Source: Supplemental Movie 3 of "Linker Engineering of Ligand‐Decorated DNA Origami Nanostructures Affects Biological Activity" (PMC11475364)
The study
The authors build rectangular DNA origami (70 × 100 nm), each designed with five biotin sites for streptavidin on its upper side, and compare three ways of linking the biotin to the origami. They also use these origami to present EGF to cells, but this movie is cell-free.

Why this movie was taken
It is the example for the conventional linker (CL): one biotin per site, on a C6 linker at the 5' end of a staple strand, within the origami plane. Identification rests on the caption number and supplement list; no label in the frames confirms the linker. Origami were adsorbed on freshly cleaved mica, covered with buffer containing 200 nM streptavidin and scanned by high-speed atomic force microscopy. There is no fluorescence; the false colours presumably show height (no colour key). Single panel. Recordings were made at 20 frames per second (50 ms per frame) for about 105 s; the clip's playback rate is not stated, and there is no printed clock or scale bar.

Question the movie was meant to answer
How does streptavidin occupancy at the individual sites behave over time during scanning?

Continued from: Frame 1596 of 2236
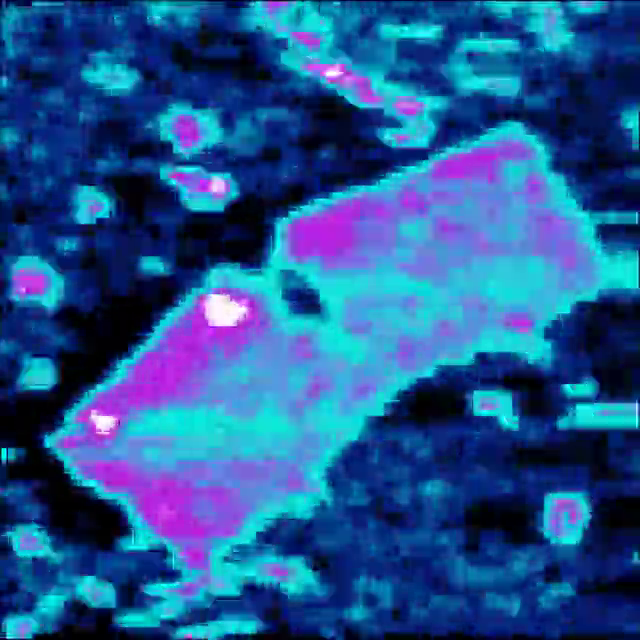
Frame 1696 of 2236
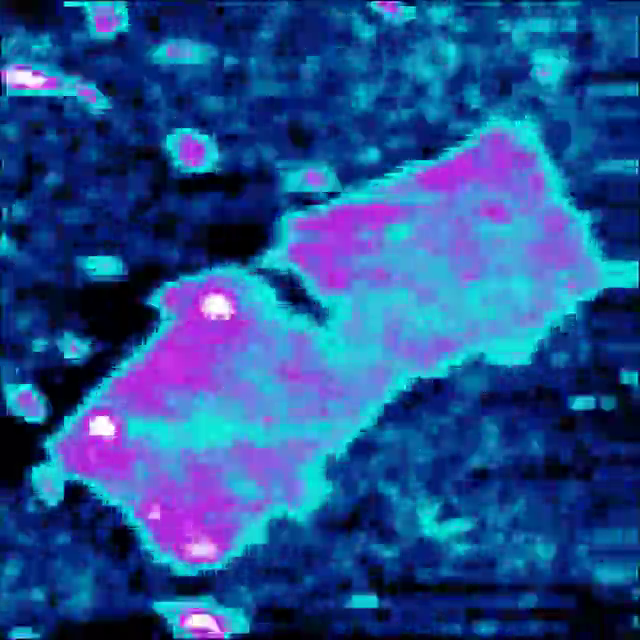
Each outer-edge site on the lower-left origami loses its streptavidin once in these 5 s, and each refills almost at once. The notch-side peak fades over about 0.4 s, is gone at about 2.2 s and is tall again 0.2 s later, its first loss in nearly 30 s. The farther site is empty at about 3.6 s, leaving a clean corner, and is also refilled in the next sample. It shrinks again just before the end and recovers, which fits tilting or another exchange. Such rapid returns show that both biotins are still intact.

Bumps near the lowest corner become clearer, with one at about 1.7 to 3.5 s and a tall particle jutting off the corner tip shortly before the end, followed by two small spots. All lie off the biotin site, which stays empty, so they are probably particles or a feature of the corner itself. A particle joins the outer edge at about 4 s and slips away. The inner site, centre and neighbour gain no clear peak.

The bridge across the notch opens by about 2 s and then closes only briefly, so the fuller stacking I suggested earlier was at best reversible; flexing at the seam fits better.

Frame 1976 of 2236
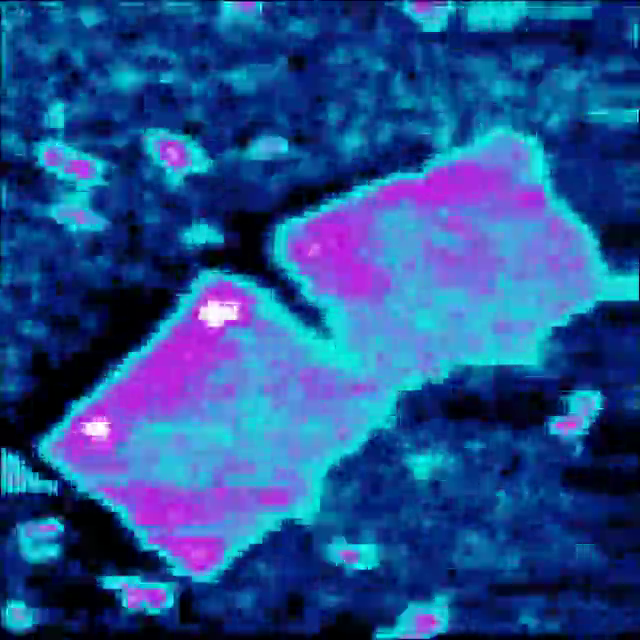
The two outer-edge sites on the lower-left origami keep exchanging streptavidin quickly while its other sites stay silent. Over these 14 s the notch-side site empties twice, near 1.9 and 2.7 s, and the farther one three times, near 5.7, 10 and 12.3 s. Every vacancy is seen in a single sample and filled by the next, within 0.4 s, so each site is occupied more than 95% of the time despite repeated loss. The corner beneath usually looks clean when the peak is missing, so the protein really leaves its place rather than being hidden by a disturbance. The notch-side peak broadens midway, perhaps from protein wobble or a tip effect.

The lowest-corner site shows at most two faint, momentary bumps; the stronger flicker there lies nearer the corner tip. Particles gather beside it, and the edge is ragged and indented at 7 s but whole by 9.4 s, so tip-driven contact without lasting damage is likely. The inner site has now lacked a clear tall peak for about 78 s; the centre and neighbour also capture nothing lasting.

The bridge across the notch is mostly open, closing briefly near 7, 11.5 and 12.5 to 13 s, so this contact is reversible.

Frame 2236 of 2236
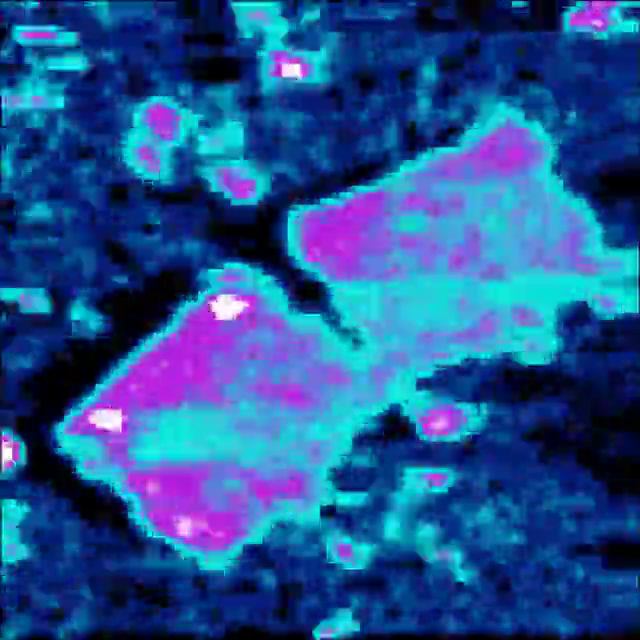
The lower-left origami ends the movie with two of five sites displaying streptavidin. The notch-side site carries a tall peak in every sample of these 13 s. The farther site is empty once, near 11 s, and is filled again 0.2 s later. A tall particle had just been pressed against the outer edge near that site, indenting it; it was gone as the peak vanished, so one tip sweep may have moved both. The edge is whole at once, so the DNA sheet was not visibly harmed.

The lowest-corner site stays empty apart from one faint bump, now about 93 s since its last tall peak. The brighter spots there, clear at 2 s and faint at the end, again sit nearer the corner tip, so they probably report the corner's own structure or loosely held particles rather than this biotin. The inner site has lacked a peak for about 91 s and the centre for even longer, so all three are probably disabled or inaccessible. The neighbour again captures nothing lasting.

Because the sheet survives, occupancy seems limited by individual attachments, probably strained by tip force, rather than by origami breakdown.

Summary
Biotins on staple strands let a flat DNA origami capture streptavidin from solution, and repeated scanning tests those attachments. At 0.3 s, the lower-left origami displayed all five designed proteins, while its neighbour had one clear peak. Sites then fell silent one by one. The central protein was last seen at about 1.3 s and the neighbour's peak at about 13 s. The lowest-corner site and the inner site near the junction each lost and regained a protein more than ten times, then stopped refilling at about 18 and 20 s. Bumps that flicker near the lowest corner afterwards sit roughly 10 to 15 nm nearer its tip, off the site.

The two outer-edge sites stayed reusable to the end. In samples 0.2 s apart, the farther one was lost 15 times and the notch-side one 8 times, and every vacancy was filled again within about 0.8 s. Their longest unbroken occupancies were about 27 and 30 s. The DNA sheet kept its overall shape, so failure was probably local to individual attachments, with tip force a likely contributor.

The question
Occupancy is dynamic and unequal: two sites exchange quickly yet stay occupied more than 95% of the time, two exchange faster and then fail, and the central one fails almost at once. Frame 6 shows five peaks and frame 2236 two. Frames 45, 441, 1045 and 1749 show the notch-side site empty, and frames 157, 697, 877 and 1897 the farther one; each is refilled soon after.

Such refilling is compatible with solution capture: reported on-rates for biotin on duplex DNA imply mean waits of roughly 0.1 to 2 s at 200 nM (PMC6394990). In other HS-AFM work, tip scanning removed streptavidin from single biotins, less often from biotin pairs, and an emptied single-biotin site stayed empty (PMC7496922). The study's companion movies fit a linker effect. On the BL origami of Movie 1, four of five sites are never empty in any sampled scan and the fifth only rarely, even though its DNA sheet is sometimes torn in the scans; the two SL origami in Movie 2 lose protein progressively. With one or two origami per movie and unknown scan force, this is suggestive only. The movie cannot establish why proteins leave, whether the same molecule returns, or whether lasting vacancies reflect lost staples or blocked biotins, and exchanges between samples may be missed.

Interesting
1. The lowest-corner and inner sites stopped refilling within about 2 s of each other, after refilling many times in under a second. A lost staple or a shielded biotin would explain it. Confidence is high that they stopped, low about why. Adding fresh biotinylated staples, or pausing the scan to see whether binding recovers, would separate these.

2. The bump near the lowest corner's tip appears with the site's own protein in several early scans and persists after the site fails. It could be unpaired scaffold or staple ends, or nonspecifically held protein. Confidence is high that it is a separate feature, low about what it is. Scanning the same origami without streptavidin would tell.

3. The neighbour held one peak, briefly exchanged, then captured nothing lasting despite sharing the same pool. It may lie biotin-side down, or lack usable biotins; its early peak may have been nonspecific. An asymmetric marker reporting which face is up would separate these.

4. The seam between the origami repeatedly bridged and reopened, including a prolonged closure from about 72 to 82 s. A tall particle sat in one bridge, but reversible end-stacking or flexing could also act. Confidence is high for reversible contact, low for its cause. Blocking stacking with poly-T ends, and scanning without streptavidin, would help distinguish them.

